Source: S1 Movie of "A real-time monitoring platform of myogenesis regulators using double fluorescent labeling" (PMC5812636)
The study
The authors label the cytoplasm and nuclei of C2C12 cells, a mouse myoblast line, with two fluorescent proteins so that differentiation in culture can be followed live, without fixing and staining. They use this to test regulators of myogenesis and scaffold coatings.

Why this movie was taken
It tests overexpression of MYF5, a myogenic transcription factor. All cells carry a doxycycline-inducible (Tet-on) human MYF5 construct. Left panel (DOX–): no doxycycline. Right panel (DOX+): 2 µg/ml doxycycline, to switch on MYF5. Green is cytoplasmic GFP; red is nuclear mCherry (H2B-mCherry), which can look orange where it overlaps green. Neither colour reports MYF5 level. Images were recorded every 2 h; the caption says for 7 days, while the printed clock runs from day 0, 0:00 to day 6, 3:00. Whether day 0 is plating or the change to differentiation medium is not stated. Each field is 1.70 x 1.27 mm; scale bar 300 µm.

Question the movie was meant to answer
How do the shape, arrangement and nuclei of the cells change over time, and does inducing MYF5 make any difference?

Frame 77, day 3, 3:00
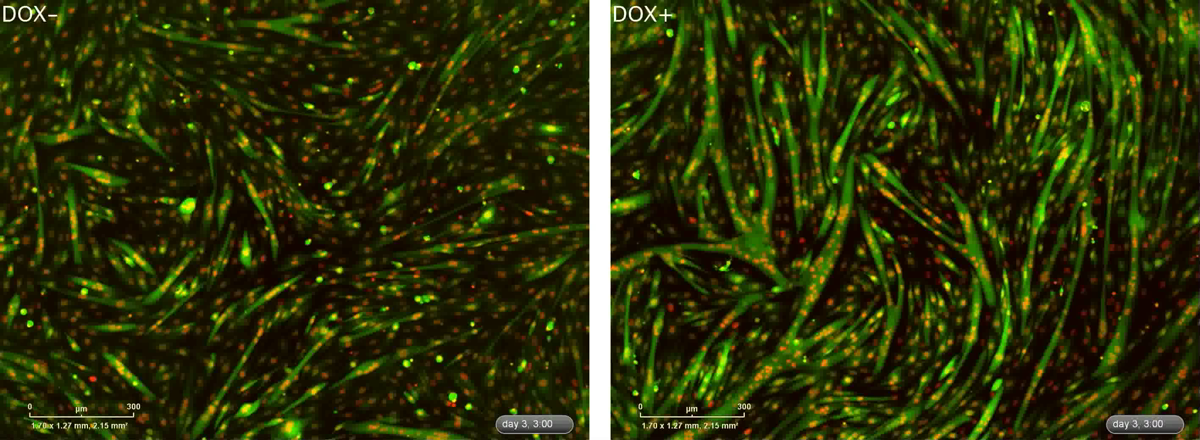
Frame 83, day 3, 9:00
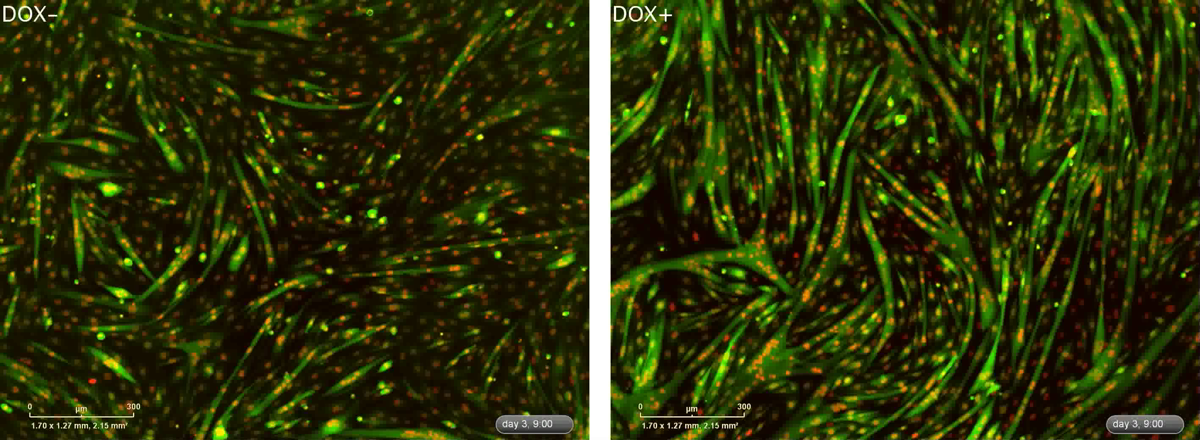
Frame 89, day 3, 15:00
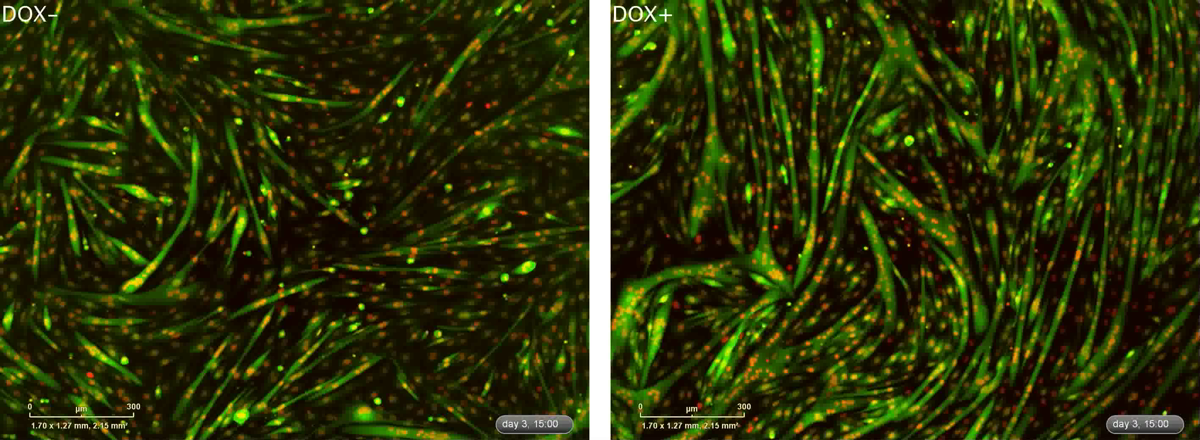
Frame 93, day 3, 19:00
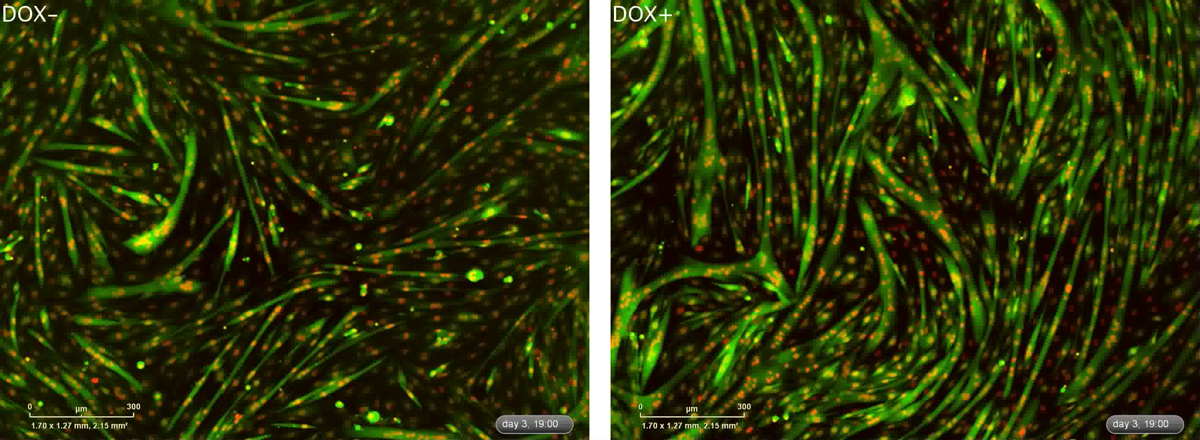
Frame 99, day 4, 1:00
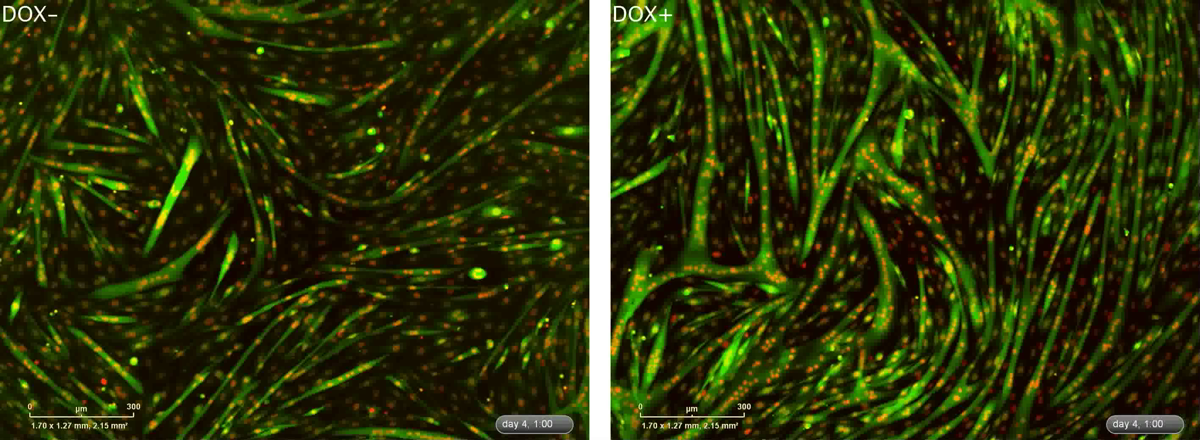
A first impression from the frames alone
Branched hubs and sheets form where tube orientations clash, resembling nematic topological defects. Seen: the largest multi-armed or sheet-like syncytia sit where aligned streams meet at an angle: a triradius at the DOX+ hub, a comet-like arch at the field centre, sharp V vertices above it, and a fan of tubes in DOX–. Parallel streams at the far side of DOX+ remain mostly narrow tubes. Known: elongated cells including myoblasts form nematic order with defects where stress and cell density can concentrate. Inference: defects laid down during early alignment may fix where tubes meet tip-to-side and later spread into sheets, so the final network could be predictable from the day 1–2 orientation field. The notes do not make this link.

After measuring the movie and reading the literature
Wide muscle syncytia may start near alignment flaws
In one well of MYF5-induced muscle cells, about half of the unusually wide fused cells lay close to places where the cell layer's alignment had broken down a day or two earlier, somewhat more than chance, but the uninduced well did not show it and the final sheets spread well beyond those places.

What is missing comes first: there is one field per condition, no other movie, no imposed defects and no stress measurement, and the only available replication, the DOX- panel, did not show the association.

Spindle-shaped myoblasts that crowd together align like rods in a liquid crystal, leaving topological defects where alignment cannot be satisfied. The first reader proposed that branched hubs and sheets form at such points, so that the final network is foreseeable from the day 1-2 layer.

I measured orientation in 75 distinct images (each is duplicated). Order rises and defects disappear in both panels, sooner in DOX+. The DOX+ hub lies on a comet-type (+1/2) defect followed for 52 h, and the DOX- fan on another. The hub is therefore not a topological triradius, and the arch and V corners are bends without defects at the scale used.

Do earlier defects mark where syncytia later widen? In DOX+, 4 of 7 wide objects at day 4 and 5 of 9 at day 4.8 lie within 50 µm of day 2 defects, against 22 and 26% of random placements (binomial P 0.05 and 0.06); other time pairs give P 0.07-0.34. The area-based test is stronger (p 0.01-0.10 for t49-67), is absent in narrow tubes, and is mostly not significant when limited to the left part. I added the missing circularity test: without objects that were already wide in the defect window, the association holds (p 0.001-0.09 across comparisons), including p 0.03 for the final frame with 6 of 10 objects; with all objects the final frame is not significant. Many tests were run without correction. In DOX-, 3-5 objects show nothing.

Defect sign did not matter in DOX+: 3 of 3 long-lived -1/2 and 1 of 2 long-lived +1/2 defects later had a wide syncytium nearby. In DOX- it was 0 of 2 and 2 of 3. This does not reproduce a +1/2 rule.

Late growth is seen clearly. 74% of the final wide area lies within 60 µm of earlier wide area (25% by chance); tubes merge, corners web and retract. The aligned right side, without defects in the sampled frames t38-67, goes from 0.011 to 0.111 wide. The final network is not simply read off the early field.

The source paper reports only nuclei count and fusion index for MYF5. Nearest in print is PMC13594122: chick myoblasts fuse preferentially near stable +1/2 defects. PMC10019763 shows C2C12 piling up at stationary +1/2 defects. What remains is a tentative extension to syncytium width in one C2C12 field; mechanism is untested.

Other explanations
1. Chance plus large-scale heterogeneity: long-lived DOX+ defects and early wide syncytia both lie left and centre for unrelated reasons. For: left-only p mostly 0.08-0.21, DOX- null, binomial P at best 0.05. Against: narrow tubes not enriched; fresh-object test positive. About 40%.
2. Early density or precocious fusion: green of the same windows did not predict wide area at t49-67 (rank 0.41-0.59, p at least 0.12) but is borderline for t74 (0.62, p 0.056 for t27-35), and single-frame green at t38-44 predicts t74 (p 0.01-0.02). In DOX- early green predicts t67 (0.70, p 0.03), better than defects do. About 10% as sole cause in DOX+; open in DOX-.
3. Contraction and detachment: V tips retract and free DOX- tubes shorten and join. Fits step B; does not by itself place the first objects.
4. Circularity, the fused object makes the defect: wide area is present in small amount by t23-35 (0.3-2%), so it was not excluded at first; removing those objects strengthens the association. Tubes still narrower than the cut could nevertheless have shaped the t27-35 field, less so t18-26. DOX+ defects that reappear at t65-74 are inside sheets and are probably of this kind.
5. MYF5-specific sheets: DOX+ has about 5x more wide area at t74 (0.127 against 0.025), one well each and earlier fusion, so not separable from timing.

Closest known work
Nearest: PMC13594122 (Le Toquin et al., Nat Commun 2026; opened in part): chick primary myoblasts; order rises, defects annihilate, some stay stable; 678 fusion events concentrate near +1/2 heads and are fewest near -1/2; decellularised matrix re-imposes the pattern. Same: order rise, defect loss, stable defects, fusion products near defects. Different: here mouse C2C12, about 6 days, width of syncytia rather than fusion events; and in DOX+ no preference for +1/2 over -1/2 among long tracks, which does not reproduce their sign rule.
PMC10019763 (Crisscross multilayering, PNAS Nexus 2023; passages opened): C2C12 accumulate and bilayer at stationary +1/2 defects, with non-differentiating cells.
PMC7408620 (passages opened): wide myosac-like myotubes in myosin VI knockout, no orientation field.
Left as new: only the relation of earlier defects to where syncytia become wide, and the later spread of sheets away from defects, in one C2C12 field.

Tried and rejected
Disorder (1-S) and bend as predictors: less consistent than defect density. Single-frame predictors: unstable; for t49 in DOX+, defects of t29 give p 0.01 but those of t34 give 0.29. Defects of t5-15: p 0.04 and 0.03 at t49-58, nothing later in DOX+; p 0.03 for DOX- t74. Sign as a predictor of wide area: no difference in DOX+. Myotube tissue around +1/2 versus -1/2: DOX- 0.30 vs 0.13, DOX+ 0.41 vs 0.29 (base 0.18, 0.33), but by site this is 3 vs 3 (0.50, 0.26, 0.21 against 0.18, 0.03, 0.23) and 1 vs 1, and one DOX+ -1/2 site tracked t2-40 later carried tissue 0.50-0.80 and a wide sheet; the 'bare -1/2' idea is dropped beyond a single DOX- site (x295,y235, t35-74, tissue 0.00-0.06). Head versus tail: DOX+ 0.40-0.44 vs 0.32, one site; DOX- no difference. Width cut r13 gives no association at t49 (p 0.11-0.36); r9 and r13 otherwise p 0.01-0.07 at t49-67. Object distances in DOX- at t67-74 no better, mostly farther, than random for t18-26. Two runs returned nothing, presumably timeouts, and were redone. Tracks at the image edge and beside the burned-in clock were not interpreted.

